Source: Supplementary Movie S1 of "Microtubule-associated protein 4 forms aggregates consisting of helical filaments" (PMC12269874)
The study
The authors purify the microtubule-binding domain fragments of human MAP4 and human tau from E. coli and test in vitro, with quantum dot (QD) imaging and other methods, whether MAP4 behaves like tau, a protein known to aggregate.

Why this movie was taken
To follow the MAP4 sample in three dimensions over time, for comparison with tau under the same conditions. There are no cells. 10 µM MAP4, 50 nM QD, 10 µM heparin and 10 mM DTT in PBS were incubated at 37 °C in a well of a 1536-well plate. Red is presumably QD fluorescence, the QDs serving as nanoprobes for the protein. Single panel: confocal 3D reconstruction in a box about 124 µm wide in x, with z (height) marked to 150 µm. The printed clock (h:min:s) runs from 0:00:00 to 23:49:57.

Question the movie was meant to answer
How does the distribution of QD fluorescence in the volume change, if at all, during about 24 h of incubation?

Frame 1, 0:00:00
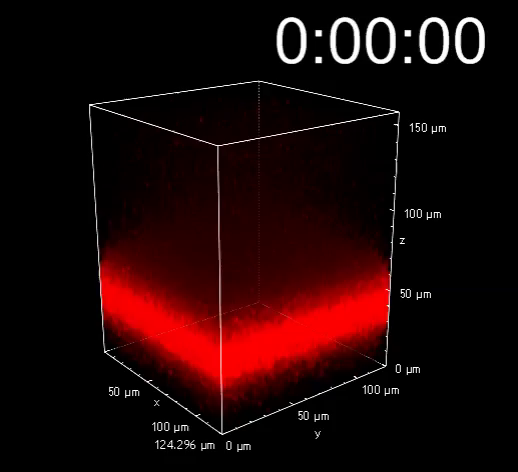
The system is a purified protein solution, most probably the microtubule-binding domain of MAP4. In cells this domain, whose repeats are related to tau's, grips and stabilises microtubules; here there is no tubulin, so the protein can associate only with itself, heparin, the QDs or the well. In tau, polyanionic heparin offsets the positive charge of the repeats and promotes β-sheet stacking into fibrils, while DTT keeps cysteines reduced and limits disulfide cross-linking. The experiment asks whether MAP4 does likewise over a day at 37 °C. With about 200 proteins per QD, the dots sparsely report where protein gathers; unlabelled QDs bind along tau fibrils in other work (PMC7139405), but they do not reveal molecular structure here.

At time zero, the protein shows no clear assembly: QD fluorescence forms a laterally continuous layer, roughly 23–60 µm up the z scale, without clumps, fibres or gaps, although its core is at the top of the display range, which would hide small differences. Above it hangs faint haze with a few barely visible specks. The layer probably marks QDs at or near the well floor, thickened by axial blur. Detection loss with depth alone is unlikely to explain the weak haze, because in the companion movie the haze reaches the top of the box much brighter relative to its layer, if the optics matched. Dots may therefore already be gathered low; earlier work with this assay spun the plate before imaging (PMC7139405). Later condensation into discrete bodies would be stronger evidence of aggregation.

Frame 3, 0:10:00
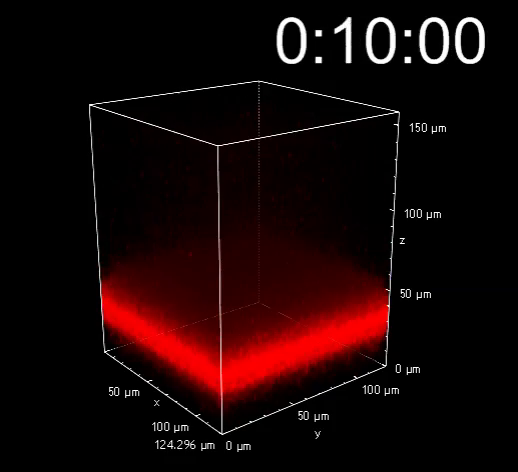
The protein still shows no clear assembly after 10 minutes. The QD layer remains continuous in the plane, without clumps, fibres or dot-poor gaps, and the solution above holds only a few barely visible specks, no more than at the start. Any early MAP4–heparin oligomers are therefore too small or too few to gather the dots visibly.

What changed is the layer's height and thickness: its bright part now lies at roughly 19–45 µm, and the haze above has lost about half its brightness. Settling could lower the upper edge, but single dots of this size should sink less than about a micrometre in 10 minutes, while diffusion keeps remixing them. The lower edge also dropped by about 4 µm, and the layer in the companion movie drops by about 5 µm at the same time, which fits a focal shift as the plate warms better than material falling onto a fixed floor. The thinning is probably partly lower QD brightness, through warming or bleaching, though adsorption of protein-bound dots to the floor could contribute. This is therefore not yet evidence of aggregation.

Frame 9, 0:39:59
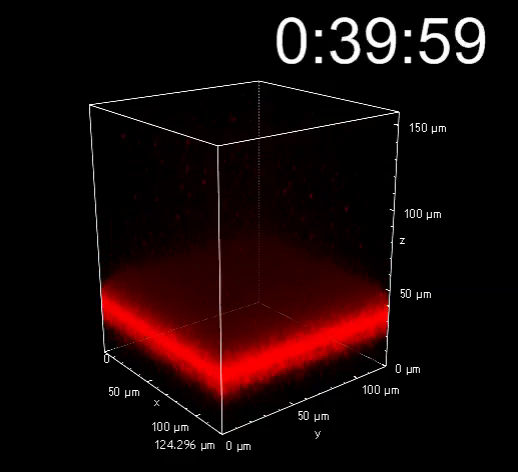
The protein is probably beginning to form discrete assemblies in the solution. Faint specks of QD fluorescence now dot the volume above the layer, from about 80 µm to near the top: about half a dozen stood out by 30 minutes, and one to two dozen by 40, while the haze between them dimmed slightly. At 50 nM there are roughly 30 dots per µm³, so dispersed dots should blur into an even haze. A distinct speck therefore suggests many dots held together, plausibly by MAP4–heparin clusters.

The specks are still dim and sparse, so detector noise or QDs clumping without MAP4 remain possible, and their molecular structure is unknown. No downward movement can be followed. The layer below has thinned slightly and lost about a tenth of its signal but remains continuous, so most detected dots have not visibly condensed.

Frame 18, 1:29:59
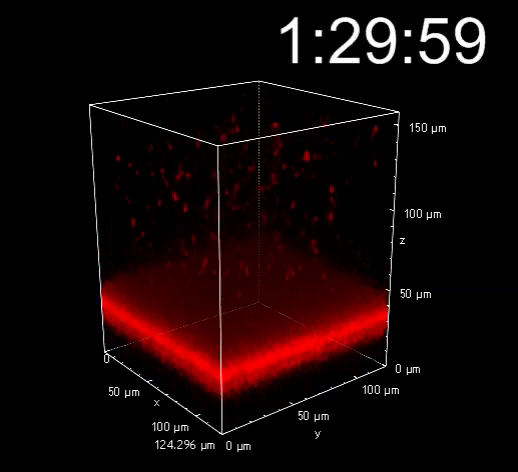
MAP4 is probably assembling into larger, dot-rich clusters throughout the solution. The growth was uneven: the faint specks of 40 minutes were sparser at 1:00, a few brighter bodies stood out by 1:10, and by 1:30 dozens, clearly brighter and larger, filled the volume from just above the layer to near the top. A slow start followed by a faster rise would fit nucleation, then growth by protein addition and cluster collisions, but these few time points cannot separate the two.

Detector noise now looks unlikely, though without a protein-free control QD clumping by heparin or salt remains possible. The bodies keep no recognisable positions between time points, so they are probably free, drifting or sinking through the box, rather than joined in a fixed network. Their vertical elongation is probably axial blur, not fibril shape. The layer below thins slightly but stays continuous, so the visible clusters do not yet account for most of the detected dots.

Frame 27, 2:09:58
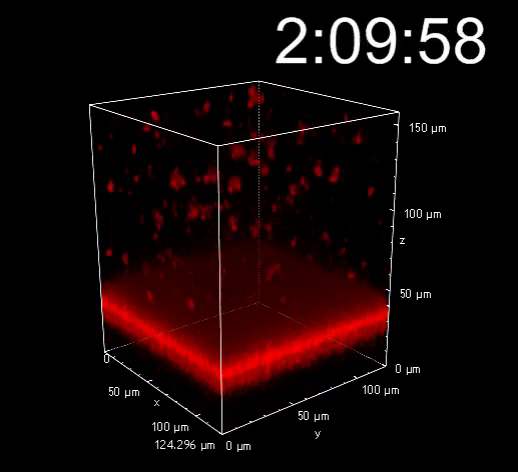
The clusters, probably MAP4–heparin–QD assemblies, are now coarsening: small ones appear to be merging or collecting onto larger ones. At 1:30 most bodies were about 3 µm across; one or two larger ones stood out by 1:40, and by 2:10 many reach roughly 5–9 µm, blur included, with lumpy outlines and fewer fine specks between them. Larger bodies without a matching rise in number suggest that cluster–cluster sticking now contributes more than new nucleation. The lumpy shapes hint at loosely joined clumps rather than smooth droplets, but the resolution is too coarse to settle this or to show fibrils.

The sharpest change came between 2:00 and 2:10, and individual bodies still cannot be followed. Loose clusters this size could sink through the whole box within 10 minutes, so some probably grew higher in the well and are only passing through. The layer remains continuous and little changed, with no visible deposit on it.

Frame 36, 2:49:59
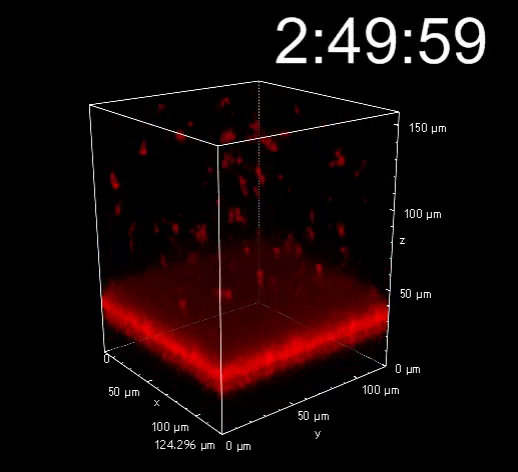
The MAP4 clusters, still presumed to contain heparin and QDs, are now thinning out in the solution rather than growing further. The bodies that can be told apart fall at each time point, from nearly 60 at 2:10 to under 40 at 2:50, with fewer fine specks between them, while the survivors are still roughly 5–9 µm lumpy clumps. Overlap along the line of sight and drift through the box make any one count uncertain, but the direction is consistent. If merging continued alone, fewer but larger bodies should appear. Stable size with falling number instead suggests that larger clusters are leaving, probably by sinking, while the supply of small ones runs down.

The layer gives modest support: its bright band, fairly smooth at 2:10, is now more mottled and slightly dimmer, and on one side the mottling starts to repeat from one time point to the next, as fixed deposits would. Clusters reaching the floor, or dots there gathering into aggregates, would make it uneven; dimming could reflect loss of dispersed dots or bleaching. No cluster is seen landing, and the layer remains continuous, so settling remains an inference.

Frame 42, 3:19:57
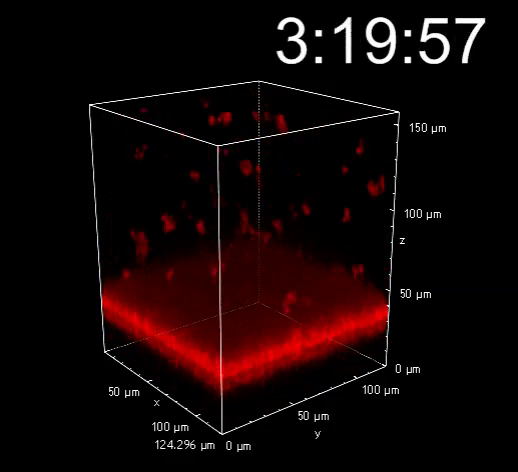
MAP4 clusters are probably still merging while also being lost from suspension. Fewer bodies and fine specks remain than at 2:50, and by 3:10 a few loose, lumpy groups reached about 10–20 µm, blur included, with one row of lumps spanning about 30 µm, although overlap along the line of sight could enlarge some. At 3:20 most bodies are again roughly 5–10 µm, so the typical size has hardly changed. Fewer bodies with a few larger groups fit continued sticking together alongside settling. Clusters still near the top suggest that material keeps arriving from higher in the well.

The QD layer now gives better evidence of deposition. A bright patch that was not distinct at 2:50 appears in its band by 3:10 and stays in the same place at 3:20, and the mottling on both sides now keeps its pattern between time points, whereas the suspended clusters change positions. The patch is probably an aggregate stuck on or near the floor, though local growth there could look the same. The rest of the layer remains continuous, so many dots are still not visibly clustered.

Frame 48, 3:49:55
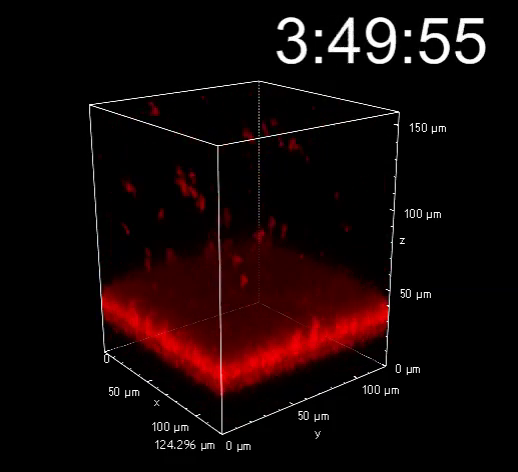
MAP4 clusters are probably joining into longer, loose aggregates while the number left in suspension falls further at 3:50. At 3:40 a string of lumps about 25 µm long hangs in the upper solution, and at 3:50 a longer one, about 30–35 µm, lies elsewhere, with fewer separate bodies around it. Lumps that stick on contact without fusing would give such open chains. Liquid droplets alone would tend to round up, but droplets of tau repeats became linked by tube-like bridges within minutes of adding heparin in other work (PMC5561136), so strings do not rule out a liquid origin. Several bodies at 3:50 also slant the same way, so drift during the z-scan may stretch them, and neighbours could merely overlap in the view. The strings are far too coarse to be single fibrils.

The QD layer has become more uneven, with several bright patches and small peaks along its upper edge by 3:50, and it is slightly thicker and 6–8% brighter than at 3:40. This fits more aggregates settling onto material near the floor, or growing there, although no landing is seen. The layer is still continuous, so much of the QD population remains outside discrete clusters.

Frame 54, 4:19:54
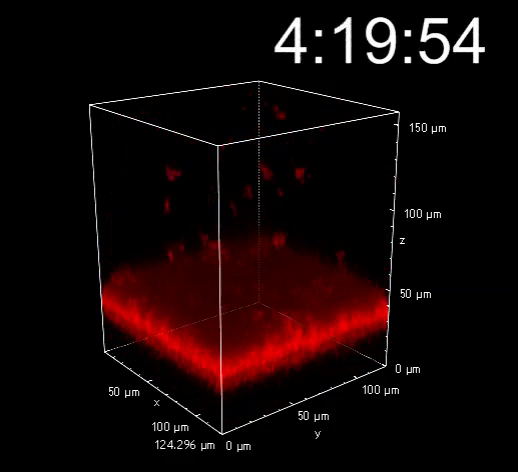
MAP4 clusters are still leaving suspension, but unevenly. At 4:00 the solution held at least as many bodies as at 3:50, and by 4:20 only about a dozen or so clear ones remained. Such swings fit clumps arriving in batches from higher in the well and sinking through or drifting out of the imaged volume, on top of a slow overall loss. The survivors are still lumpy and roughly 5–10 µm, so individual clusters show no clear further growth. Long strings are absent at 4:20, and many bodies at 4:00 slanted the same way, so drift during the z-scan probably explains part of the earlier string shapes.

Near the floor, the layer's outline is rebuilt between 4:00 and 4:20. The peak seen at 3:50 and 4:00 sinks back to a small remnant, while a new mound about 10 µm wide rises over the main bright patch some 15–20 µm away, with a smaller spot beside it. The patches within the layer keep their places meanwhile, so the field has not simply shifted. A clump that landed in the 20 minutes between scans would look like this, and the lost peak may have been a loose deposit that flattened or moved on. This is the best sign of deposition so far, although the landing itself was not caught.

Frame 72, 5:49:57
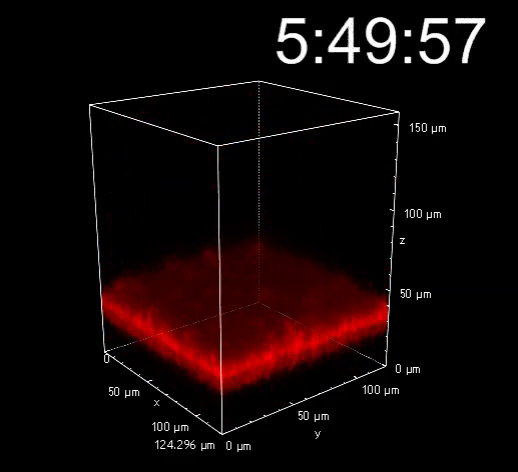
MAP4 clusters have now disappeared from the imaged solution, probably because the last ones sank and no new visible ones are forming to replace them. Several bodies remained at 4:30, including a lumpy string about 25–30 µm long that keeps open chains possible, although scan drift could still stretch it. By 4:50 almost nothing hung there, at 5:00 only a speck or two, and from 5:20 none. So abrupt an end fits the last clumps from the top of the liquid column passing through. General QD bleaching is unlikely to have erased them, because the layer loses only about a tenth of its signal since 4:20; clusters falling apart or sticking to the well walls remain possible.

The floor layer supports deposition in its shape but not in its amount. The new mound and the bright patches hold their places from 4:30 to 5:50, and the layer's outline now barely changes between time points, as settled aggregates would give. Yet the layer neither thickens nor brightens as the last clusters leave, so they either added little or landed elsewhere. Clear solution need not mean protein-free, since small oligomers or unlabelled MAP4 would be invisible.

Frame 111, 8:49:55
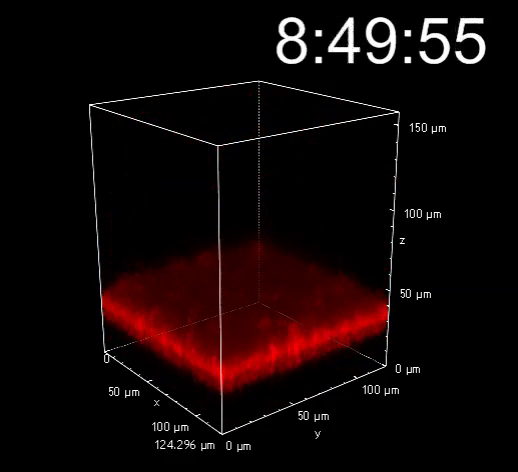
The MAP4 system has reached a near-steady state, with almost no visible clusters in suspension and the deposits near the floor largely unchanged. One small clump near the top of the box at 6:10, with a fainter one lower down, and two faint specks at 6:30 are probably the last stragglers sinking or drifting through. They are gone by 6:40, and none is seen at the later times.

The lack of a second wave suggests that sticky protein, heparin or free QDs became too scarce to build new visible clusters. If the dots ran out first, MAP4 could still be assembling unseen.

The QD layer stays continuous, and its main bright patch and the raised mound over it hold their places for three hours, with a small mound beside them clearer in the later hours. This fits aggregates anchored near the floor that neither dissolve nor spread. The layer's brightness changes by only about 2% and its thickness hardly at all, so there is little sign of further deposition or progressive bleaching.

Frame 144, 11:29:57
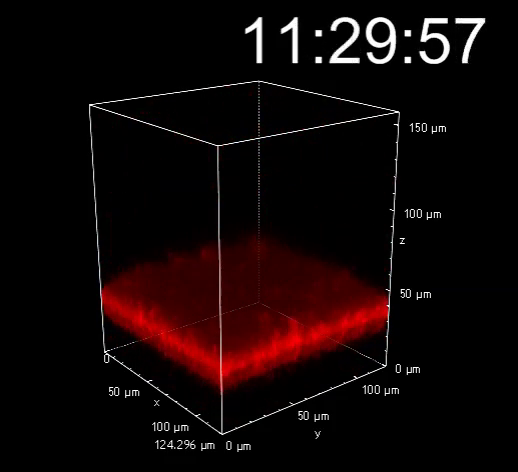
The MAP4 system stays in its late plateau: no visible clusters reappear in the solution over these 2 h 40 min, and the deposits near the floor mostly hold their places. With nothing seen arriving from above, the supply of large sinking clumps is probably exhausted, although small or unlabelled MAP4 assemblies could still be forming unseen.

The main bright patch in the QD layer and the mound beside it persist, which fits aggregates attached at or near the floor. Neither clearly spreads nor shrinks, so dissolution or fluid-like wetting looks unlikely on this timescale. A small bump near the far edge of the layer becomes slightly more distinct by about 10:00 and remains to 11:30. It could be slow local gathering of dots, but the gain is small and a slight focal shift might expose it. The layer's overall brightness is nearly unchanged, so neither substantial new deposition nor steady bleaching is evident.

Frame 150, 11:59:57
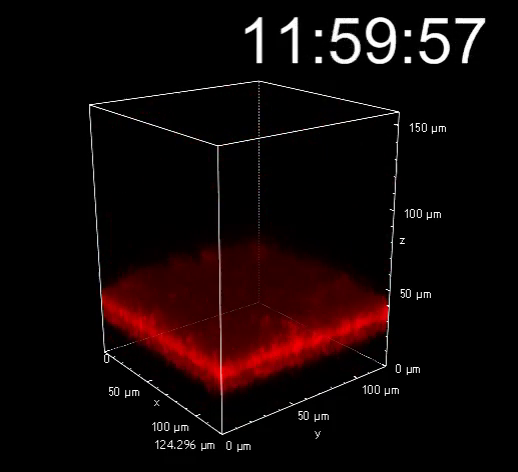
The MAP4 system stays in its late plateau: no clusters return to the solution in this half hour, so there is still no sign of a second wave of visible assembly.

The deposits near the floor also stay put. The main bright patch looks more broken up along its edge at 12:00 than at 11:50, but its contrast with the surrounding layer and the height of the mound over it are the same within scan-to-scan variation, and the mound beside it and the bump at the far edge remain. The aggregate has therefore not measurably loosened, spread or dissolved. The whole QD layer sits about 1.5–3 µm lower at 12:00, at both its upper and lower edges, which fits a small focus or stage shift better than settling and could account for the change in outline. The layer's overall brightness is little changed, so neither deposition nor loss of dots is evident.

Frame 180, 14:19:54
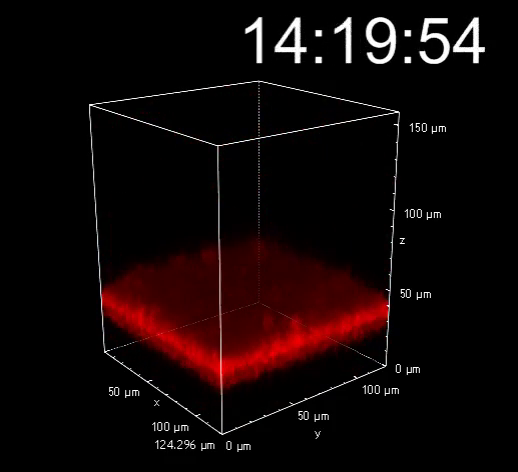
The MAP4 system remains in its late plateau, and the main deposit near the floor proves durable. Its bright patch is present at every time point, clearest at 12:10 and weakest around 12:30 and 13:10, with the mound over it and the one beside it still in place at 14:20. Fluctuation around one fixed spot is what scan noise and small focus shifts would give; dissolution or break-up should instead weaken the patch progressively. The whole QD layer also sits 2–3 µm higher at 14:20 than at 12:00, so the imaging height does wander by this amount.

The solution is clear except at 13:10, when one small body about 3–4 µm across and as bright as the clusters of the earlier wave hangs above the layer. It is gone at the next time point, as a stray cluster sinking or drifting through would be. One such body does not amount to renewed assembly. Steady layer brightness gives no sign of appreciable new deposition, though unlabelled MAP4 could still be rearranging within the deposits.

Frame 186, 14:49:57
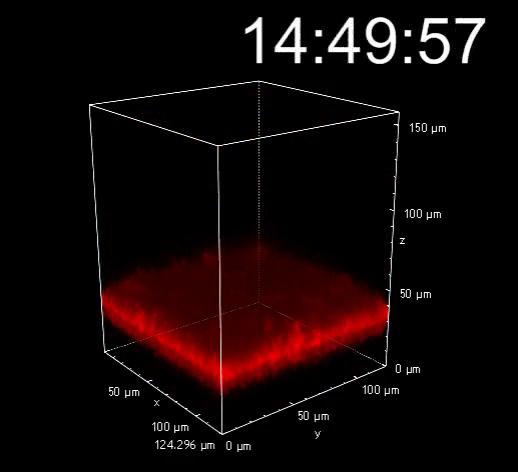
The MAP4 system remains in its late plateau: no clusters return to the solution over this half hour, and the main deposit near the floor persists. Its bright patch and neighbouring mound are still in place at 14:50, as expected for an aggregate held at or near the surface.

The patch looks more broken up along the layer's edge at 14:50, but it stands out from its surroundings at least as well as at 14:20, and a similar ragged outline has come and gone before, so this is not evidence of the aggregate fragmenting. The whole QD layer also sits about 2 µm lower, at both its upper and lower edges, which again fits focus drift rather than settling. Layer brightness barely changes, so neither new deposition nor loss of dots is evident, though unlabelled MAP4 could still rearrange unseen.

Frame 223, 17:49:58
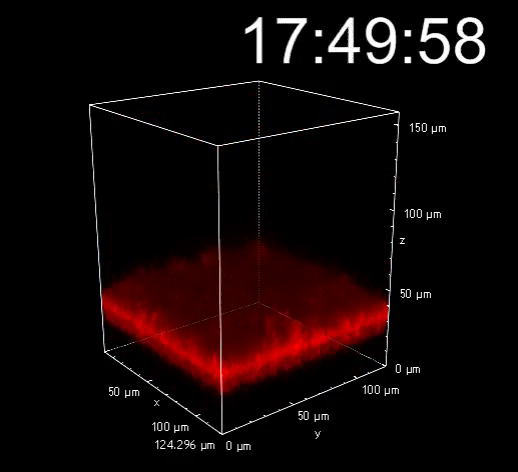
The MAP4 system remains in its late plateau for these three hours: no lasting clusters return to the solution, and the deposits near the floor keep their places. One body about 5–7 µm across, nearly as bright as the clusters of the earlier wave, hangs well above the layer at 15:40, with a fainter speck near the layer's edge; both are gone by 15:50. It is probably a stray clump sinking or drifting through, perhaps one shed from higher in the well, so the solution is not wholly free of aggregates. But the suspension has been almost clear for about 12 hours, far longer than the few hours in which the clusters formed and left, so a delayed second round of visible assembly looks increasingly unlikely.

The main deposit's bright patch is muted only at 15:50 and is back by 16:00, standing out as usual at 16:50 and 17:50, while the mound beside it and the bump at the far edge persist. So brief a dip is scan variation, not dissolution. Two barely visible specks at 15:50, one of them apparently beneath the presumed floor, are more likely noise than aggregates. Layer brightness is nearly steady, though unlabelled MAP4 could still be assembling unseen.

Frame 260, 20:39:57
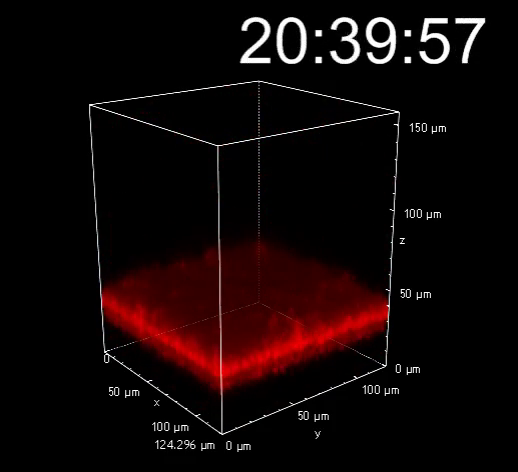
The MAP4 system remains in its late plateau: no visible clusters return to the solution over these 2 h 50 min, and the main deposit near the floor persists. The solution is clear at every time point, so any further MAP4 assembly is either too small to resolve or carries too few QDs to be seen.

The main bright patch and its mounds keep their places to within a few micrometres, with ups and downs no larger than scan-to-scan variation, which favours an aggregate held at or near the surface over one that is dissolving or spreading. The one slow change is on the layer's other cut face, where a second deposit becomes more distinct: a low mound over an existing bright patch stands out at 18:10, is weaker around 19:10 and is clear again by 20:40. Dots may be gathering there locally, or a slight sideways drift may be bringing the deposit into the imaged face. The layer's total brightness is nearly steady, so there is no clear sign of new deposition or loss of dots.

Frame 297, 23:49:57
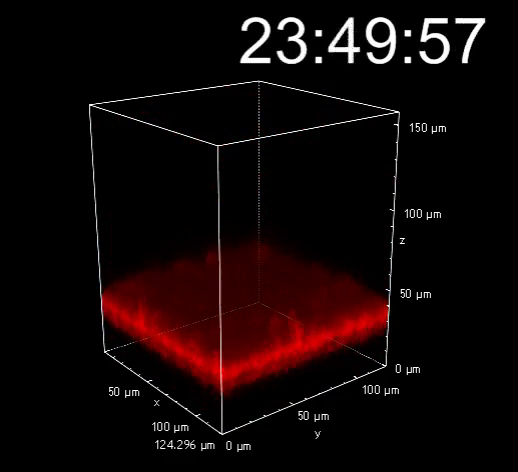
The MAP4 system ends the day in its late plateau: the solution stays clear of visible clusters for these last 3 h 10 min, and the deposits near the floor keep their places. The main deposit and its mounds stand out well at 23:50, about 20 hours after bright patches first appeared in the layer, which favours stable, attached aggregates over ones that dissolve or spread. The second mound, on the layer's other cut face, remains distinct throughout, by slow local gathering of dots or slight drift.

Over the whole day, a small part of the visible QDs moved into suspended clusters within about 1.5 hours. These coarsened to about 3.5 hours, were nearly gone by 5–6 hours, and did not return as more than single stragglers. The layer, far from gaining, lost about half its visible signal, most of it in the first 1.5 hours, probably through warming, bleaching or quenching; after about 6 hours it is steady. What it did gain, mostly between 2:20 and 4:20, is a lasting pattern of patches and mounds. Protein-driven clustering followed by settling is the simplest explanation, but no landing was caught. Without a protein-free control or finer structural evidence, the movie cannot show that MAP4 formed tau-like fibrils.

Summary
MAP4's microtubule-binding domain (assuming this is the MAP4 movie) is incubated with heparin, whose negative charge probably offsets that of the basic repeats and lets the proteins associate; QDs report where assemblies gather. At 0:00 QD fluorescence forms a continuous layer, probably near the well floor, with haze and only a few barely visible specks above. Specks become numerous by about 0:40, and about 50 brighter clusters fill the solution by 1:30. By 2:10 their number is about the same but many are lumpy and 5–9 µm across, consistent with small clusters sticking together. From 2:10 their number falls, from nearly 60 to about a dozen at 4:20, while looser groups and possible strings of 10–35 µm appear between 3:10 and 4:30. Almost none remain by 5:00; stragglers are seen at 6:10–6:30, and single bodies at 13:10 and 15:40. From about 2:20 the layer gains a lasting mottle, a main bright patch appears at 3:10 and a mound over it between 4:00 and 4:20, and these largely hold their places to 23:50. Clustering, coarsening and settling explain this most simply, but no landing was caught.

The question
The QD distribution clearly changes during incubation. A laterally even layer with haze above (0:00) gives way to discrete suspended clusters (0:40–1:30), which coarsen (2:10) and then leave the solution (5:50). A continuous but uneven layer remains through 14:20 and 23:50. The movie answers the descriptive question clearly, but the mechanism only partly. Settling is inferred: the layer's pattern fixes just as clusters leave, yet apart from a 6–8% rise around 3:50 the layer does not brighten, and over the day it loses about half its visible signal, mostly in the first 1.5 hours. The companion movie, presumably tau, follows the same course of suspended clusters leaving by about 5 h, but there the floor deposit visibly thickens, its top rising from about 55 to 75 µm, and its signal doubles. This makes settling more credible here too and suggests that this sample deposits much less QD-marked material. In earlier work with this assay, tau thickened visibly within 3 h (PMC7139405), which fits the companion being tau and this movie MAP4, though the identity remains probable. Neither movie shows fibrils or whether QDs would cluster without protein.

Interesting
1. Visible assembly occurs as a single wave, with only stray bodies after about 5 h. MAP4, heparin or free QDs may have run out. Confidence is high for the single wave, low for the cause. Measure soluble MAP4 by centrifugation at 2, 6 and 24 h, and add each component separately at 8 h.

2. Clusters appear slightly earlier here than in the companion movie (about 50 by 1:30, against about 45 by 1:40) but leave a far smaller deposit, so early clustering and final aggregate mass may be separate properties of MAP4 and tau. Confidence is moderate for the deposit, low for the timing, with one well each. Repeat in several wells, weigh or stain pelleted protein, and check that QDs bind both aggregates equally.

3. The clusters stay lumpy and sometimes seem to form strings, suggesting sticking without full fusion. Confidence is low to moderate: drift during the z-scan and overlap can imitate strings, and tau-repeat droplets become linked by tube-like bridges after heparin (PMC5561136). Use fast imaging of labelled MAP4 with photobleaching recovery, then electron microscopy and thioflavin T to look for fibrils.

4. Deposits near the floor keep their places for about 20 h without clearly spreading or dissolving, suggesting stable, surface-attached aggregates. Confidence is high for persistence, moderate for landing: the mound appeared between two scans, but local growth is possible. Compare passivated and inverted wells, include controls without protein and without heparin, and wash with high salt or heparinase to test whether charge holds them together.

